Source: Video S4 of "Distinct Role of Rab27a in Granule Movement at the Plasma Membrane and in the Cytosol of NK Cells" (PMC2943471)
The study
The authors track lytic granules in live, unstimulated NK cells, near the plasma membrane by TIRF and in the cytosol by 3D spinning disc confocal microscopy, and test the parts played by Rab27a, actin and microtubules.

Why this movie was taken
It is the microtubule-disruption condition of the 3D cytosol series. It shows a live human NKL cell stably expressing GFP-FasL, which labels lytic granules (green), pre-incubated for 30 min with 10 µM nocodazole, which depolymerises microtubules. Superimposed lines are computed granule tracks, coloured by time from blue (start) to yellow (end). Single panel, 3D view with axes in µm; each grid square 1 µm, scale bar 2 µm. There are 20 time points, stated as about 1 s each, each a stack of 40 planes 0.2 µm apart. The printed clock reads 1.524 s in the first frame and 0 s in the last, so the last frame is probably the first time point.

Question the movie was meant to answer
How do lytic granules in the cytosol move, and how far, when microtubules are disrupted?

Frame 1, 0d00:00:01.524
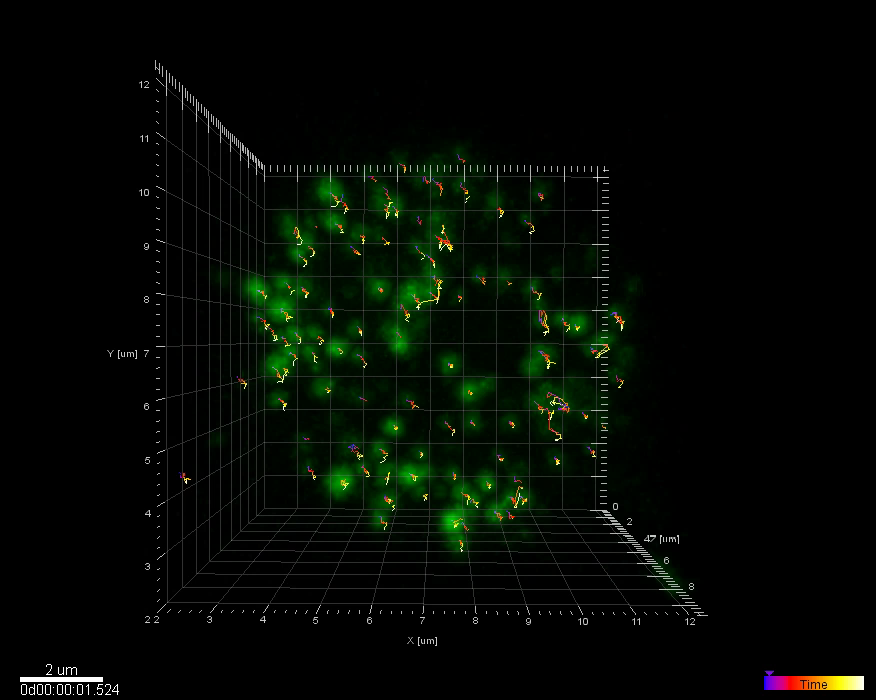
An unstimulated NKL cell holds its killing machinery in lytic granules, secretory lysosomes that carry perforin, granzymes and Fas ligand, here marked by GFP-FasL. In NK cells generally, kinesin and dynein carry granules along microtubules, and target recognition gathers them at the microtubule-organising centre, which polarises to the synapse; near the membrane, cortical actin and Rab27a also influence their behaviour. Nocodazole should have removed the microtubule tracks, so the experiment asks what movement is left in the cytosol: thermal jiggling in a crowded cytoplasm, actin-dependent motion, or transport on surviving microtubules. Microtubules are unlabelled, so their loss is inferred from the treatment.

The granules are dispersed, with loose groups toward the cell's edges and no single dense cluster; the sparse interior may be the nucleus. Dispersal fits both a resting cell and loss of microtubule-based gathering, so it cannot separate the two. The tracks, already drawn for the whole recording, show most granules confined to kinked paths of a few tenths of a micrometre. Many drift the same way, suggesting slight movement of the whole cell rather than independent transport. A few granules trace paths approaching or exceeding a micrometre, perhaps by residual directed transport, though mislinked neighbours could produce the same jumps.

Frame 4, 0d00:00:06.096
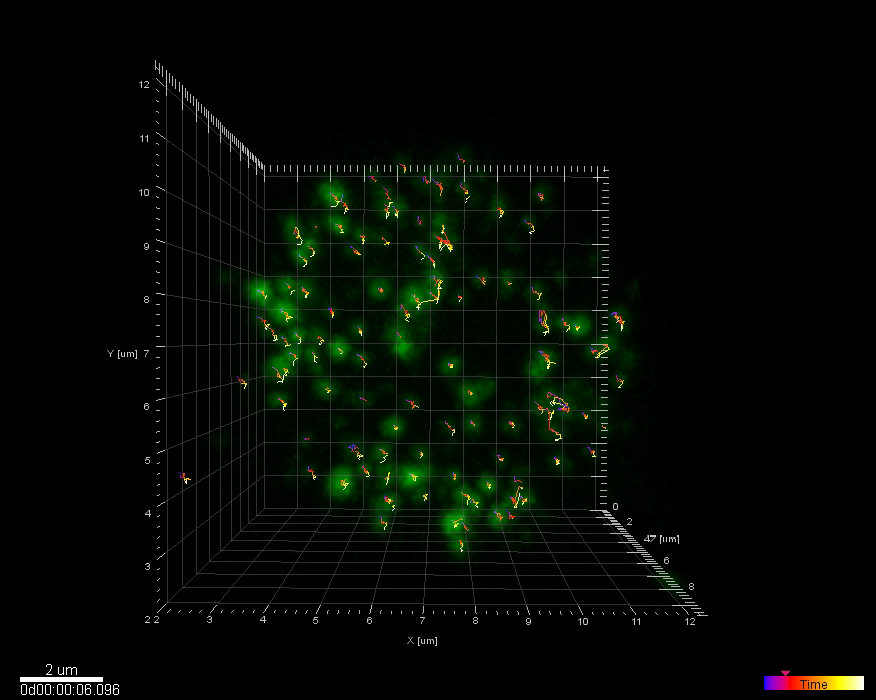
The cytosolic granules are nearly stalled: over these 4.6 s almost every one that can be followed keeps its place among its neighbours, with shifts of only about 0.1 µm or less. In cells with intact microtubules, motors commonly move such organelles at several tenths of a micrometre per second (about 0.6 µm/s for lysosomes in one study, PMC3908945), so one sustained run would have carried a granule a micrometre or farther. None is evident here, as expected if nocodazole removed most tracks.

Free diffusion in a watery fluid would also carry organelles this small much farther, and the scene holds a contrasting case. A faint, untracked FasL-positive object beyond the cell's lower edge, at the border of the imaged volume, hops irregularly, by about half a micrometre at its larger steps, between time points. It is probably a vesicle or fragment loose in the medium. The granules inside are therefore probably held back by a crowded cytoplasm, the actin meshwork or tethering to other membranes. Most of them shift slightly in the same direction, which supports the whole-cell drift suggested earlier. The longest track steps, near the upper interior group and at one edge, are mostly coloured for later times, so this quiet interval neither supports nor excludes residual transport.

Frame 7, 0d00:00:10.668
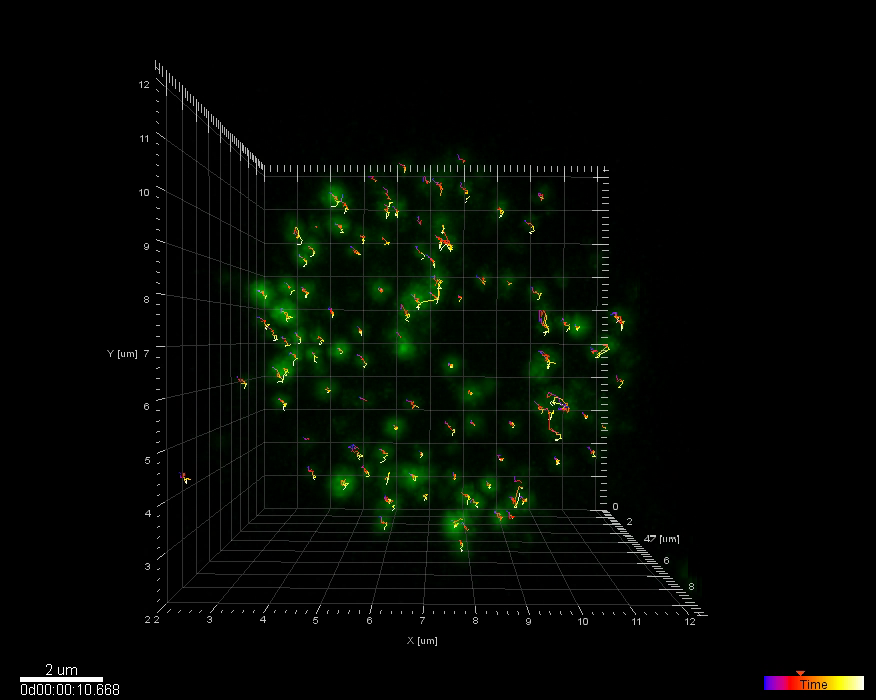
The granules stay confined: over another 4.6 s their arrangement is preserved, and most recognisable ones shift by less than 0.1 µm. Low mobility has now lasted about 9 s, longer than a brief pause between motor runs would usually hold so many granules at once. This strengthens the case that most microtubule-based transport is gone and that crowding, actin or membrane contacts restrain them. The frames cannot tell which, and movement along the viewing axis is partly hidden. The object outside the cell keeps hopping and ends at the border of the imaged volume, partly cut off, while the granules within barely move.

Some short steps at the top of the upper interior group are coloured for about the end of this interval, but no distinct bright granule visibly makes a jump there. Dim granules may have moved on surviving microtubules or actin, but linking between faint, crowded neighbours is at least as likely. One bright granule near the lower edge dims in place, which could reflect a small change in depth or signal fluctuation, and is not evidence of secretion.

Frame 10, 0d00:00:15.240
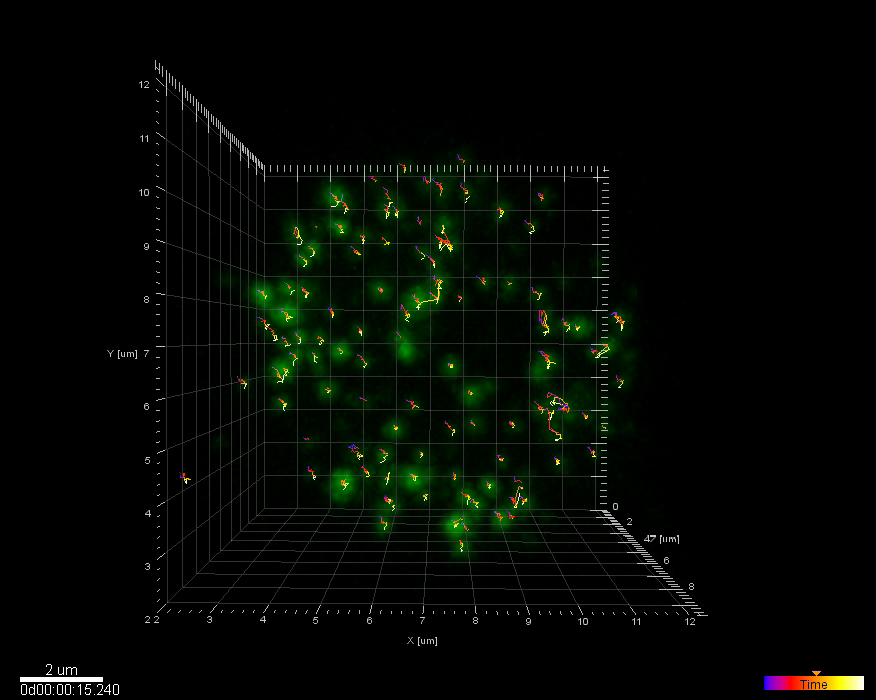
The granules remain confined: for a third 4.6 s interval, nearly all those that can be followed keep their neighbours, and none makes a clear micrometre-scale run. The restraint has now held for almost 14 s. Most of the small displacement is shared, so whole-cell drift probably supplies the larger part, and the granules' own motion is smaller still, about 0.05 µm since the start. That remainder has nevertheless grown slowly rather than levelled off, so it could reflect very slow diffusion or local creep as well as jiggling inside a cage. In either case the granules are far less mobile than lysosomes in ordinary cultured cells (average diffusion 0.071 µm²/s, PMC3908945).

Bright granules near the lower edge fade and recover in place, which makes small depth changes or signal fluctuation the likelier cause of the earlier dimming, with no sign of secretion. The long step at one edge is coloured for about this interval, yet no distinct granule visibly crosses that gap, so a switch between dim neighbours is at least as likely as a run. The long sideways step in the upper interior group is coloured for a later time and remains untested. The object outside the cell is gone by 15.2 s, probably having left the imaged volume.

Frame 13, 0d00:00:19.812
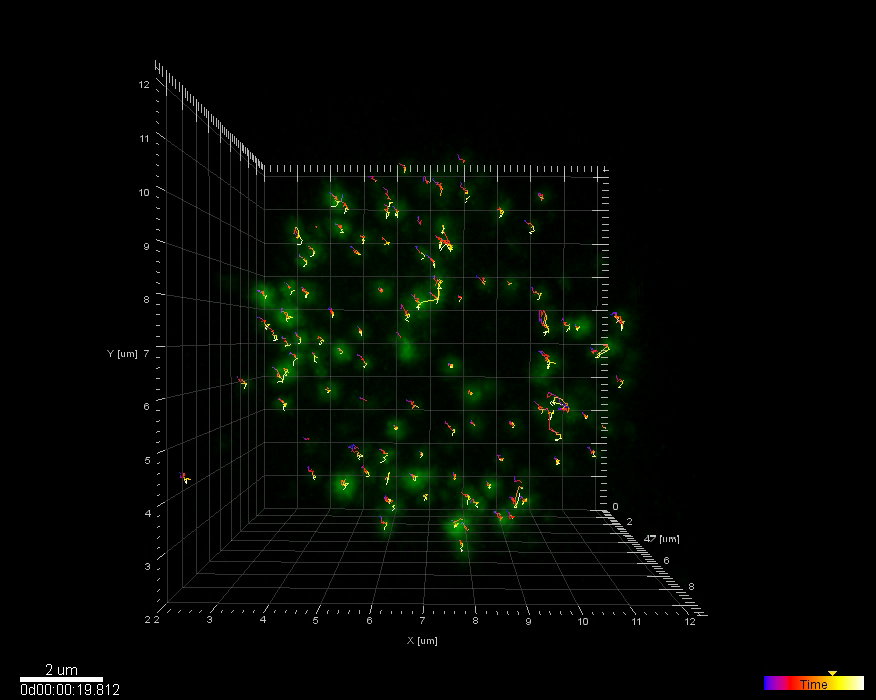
The granules are still confined: for a fourth 4.6 s interval they keep their arrangement, and shifts among those that can be followed remain at about 0.1 µm or less. The confinement has now lasted just over 18 s, without any recognisable granule making a sustained run. This makes frequent microtubule transport less likely still, but cannot exclude a rare run or one along the viewing axis.

The FasL signal in the upper interior group changes shape slightly, but no distinct granule visibly travels through it. The long vertical and sideways track steps there are coloured for later times, so they remain untested.

Just below that group, a granule, or perhaps several unresolved ones, becomes slightly dimmer without clearly spreading or leaving its place. Most other granules have faded by nearly as much, so photobleaching probably accounts for most of the change, and it gives no evidence of secretion.

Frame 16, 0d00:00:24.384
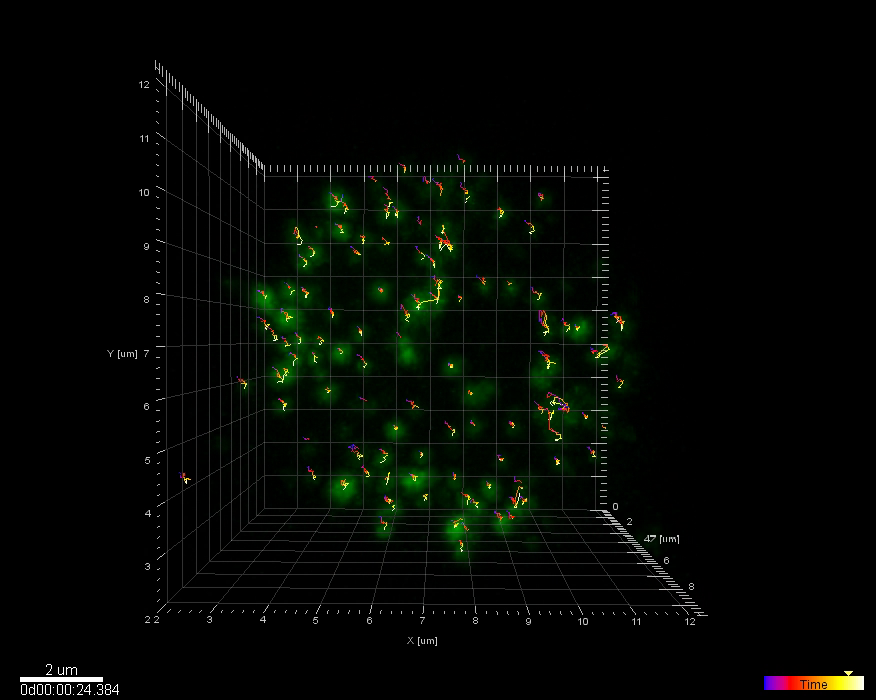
The granules remain confined through a fifth 4.6 s interval. Nearly all those that can be followed keep their neighbours, and their small shifts remain around 0.1 µm or less. The shared drift changes heading, its sideways part turning back after about 20 s, as slow movement of the whole cell could do. About 23 s have now passed without a visible sustained run or any gathering into a cluster. Steady confinement with little net progress is what would be expected if motors have lost most of their tracks while the surrounding cytoplasm still restrains the granules. Without a comparison cell, though, this movie alone cannot assign the restraint to nocodazole.

In the upper interior group, the long vertical and sideways steps are coloured for about the end of this interval, yet the FasL signal there stays a diffuse patch and no separate granule visibly crosses the gap. That makes a switch between dim neighbours the likelier reading, though a faint granule's run remains possible.

A faint FasL-positive object is again seen beyond the cell's lower edge. It appears at the border of the imaged volume at 21.3 s and moves toward the cell by about a micrometre or more over the next 3 s. It could be the earlier object returning or a second one, and a free vesicle or fragment in the medium remains the likely explanation.

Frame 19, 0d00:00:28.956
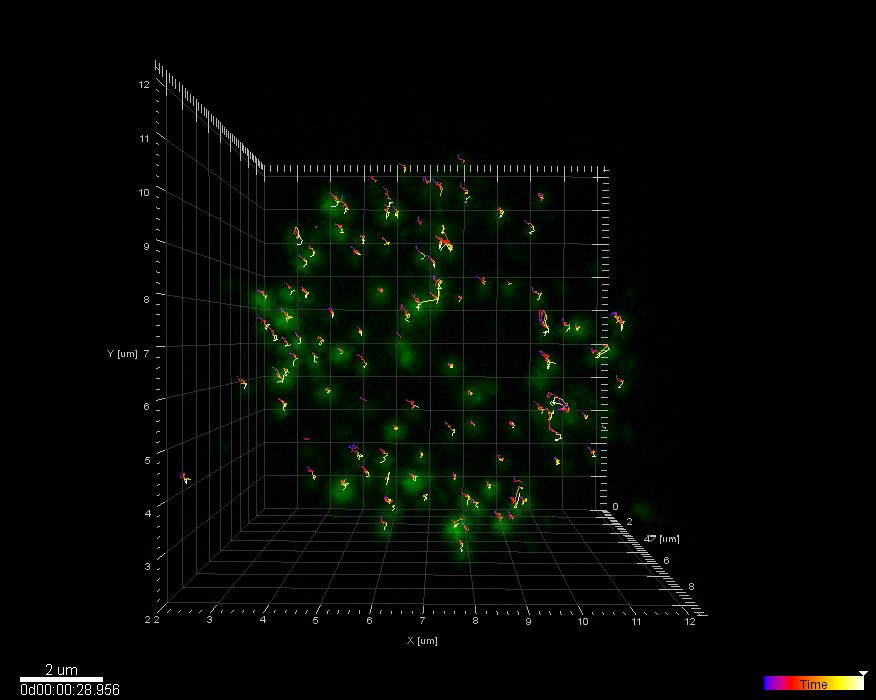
The tracked granules stay confined to the last true time point: over this final 4.6 s they keep their arrangement, shifting by about 0.1 µm or less. Across the 27 s since the first frame shown, no recognisable granule makes a sustained micrometre-scale run and no cluster forms. Shared drift supplies most of the net motion and small individual shifts the rest, consistent with nocodazole leaving motors few usable tracks. It also suggests that the cytoplasm still restrains granules without microtubules, although no frame shows whether actin, crowding or membrane contacts do this.

The faint FasL-positive object beyond the cell's lower edge behaves differently. Already present at the start of this interval, it continues irregularly toward the cell, with a step of roughly half a micrometre in the last 1.5 s after almost no movement in the step before. Such stop-and-go hops, far larger than any granule's inside the cell, fit a free vesicle or fragment jostled in the medium. A granule in a thin protrusion is possible, but the motion is too brief and irregular to count as microtubule transport.

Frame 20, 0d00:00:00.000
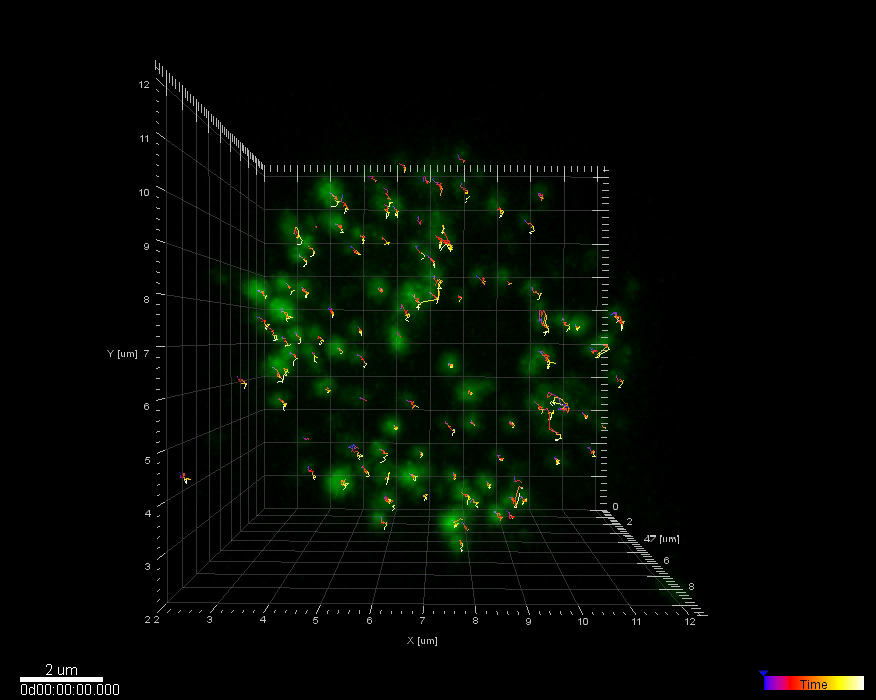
The clock has returned to zero, so this is the recording's start rather than a sudden rearrangement, and comparing it with the last time point gives the net movement over 29 s. The granules keep essentially the same map from start to end. Most end about 0.2 µm away in the same general direction, while a few move only about 0.1 µm. The small steps therefore partly add up, probably through drift, rotation or slow deformation of the cell carrying the granules with it. Once that shared movement is set aside, a typical granule has moved less than 0.1 µm on its own.

The granule, or unresolved group, below the upper interior patch shifts farthest, roughly 0.4 µm, and a granule or group near one side edge moves nearly as far. About half of each displacement is the shared drift. The remainder looks more like local cytoplasmic flow, deformation or slow creep than a motor run.

FasL signal is stronger across nearly all granules at the start, by about half again over the end; such a shared later loss suggests photobleaching, not secretion. A faint FasL-positive object lies outside the cell at the start too, roughly two micrometres from where one is seen at the end. Its presence near both ends of the recording suggests a loose vesicle or fragment wandering in and out of the imaged volume, or more than one.

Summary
An NK cell stores perforin, granzymes and FasL in lytic granules, which motors normally carry along microtubules and gather at the microtubule-organising centre on activation (PMC9088006). This unstimulated, nocodazole-treated NKL cell keeps its GFP-FasL granules dispersed throughout, with no single cluster. Over each 4.6 s interval from 1.5 s to the end at about 29 s, the granules hold their places among their neighbours and typically shift by less than 0.1 µm. Restraint by crowded cytoplasm, actin or membrane contacts probably explains this, but the frames cannot say which. Small steps in a shared direction add up to about 0.2 µm, probably through drift or slow deformation of the cell, and account for most of the net movement; the typical granule's own share is under 0.1 µm. One interior granule or unresolved group and another near a side edge move about 0.4 µm. The FasL signal falls by about a third across nearly all granules, most likely from photobleaching, and no secretion is evident. A faint FasL-positive object outside the cell hops by about half a micrometre between many time points, unlike the granules inside.

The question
The movie answers this largely for this one cell. Recognisable cytosolic granules make confined, irregular movements, with net displacements of about 0.1 to 0.4 µm over 29 s, most of it shared drift. Comparing 0 s with 10.7, 19.8 and 29.0 s shows this best, because the granule map survives and no bright granule makes a sustained run. A few tracks approach or exceed a micrometre, but the granule signal does not visibly follow their jumps. In the untreated cell filmed in the same series, granules gather around a focus with micrometre-long paths radiating from it, and the pattern is largely rearranged within about 7 s. The contrast supports a loss of microtubule transport after nocodazole. It rests on one cell each, microtubules are unlabelled, and the untreated cell was sampled more slowly. The granules' own displacement grows slowly without a clear plateau, so true caging is not separated from very slow diffusion or creep. Bleaching, faint crowded granules and movement along the viewing axis also limit the distances.

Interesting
The interior granule or group below the upper patch creeps about 0.4 µm, more than half of it in the first 9 s and more slowly afterwards; about half is shared drift. A granule or group near one side edge moves nearly as far, gaining most of its excess late. Local cytoplasmic flow or deformation could carry them. I am moderately sure of the movement, not its cause. Co-imaging the nucleus and plasma membrane would separate it from cell drift, and adding latrunculin would test actin.

The longest tracks concentrate in the upper interior and along one side. They could mark surviving microtubules, but I have low confidence, since linking errors are at least as likely. Labelling tubulin and imaging faster, with and without dynein or kinesin inhibition, would test this.

A faint FasL-positive object wanders beyond the cell's lower side from 0 to 13.7 s, is absent from 15.2 to 19.8 s, and one returns at 21.3 s and approaches the cell to the end. I am fairly sure of these movements. A loose vesicle or fragment passing through the border of the imaged volume is likely, though there may be more than one, and a thin protrusion is possible. If loose, it shows how far a small particle can move when the cytoplasm does not hold it. A membrane dye and extracellular anti-FasL would distinguish these.

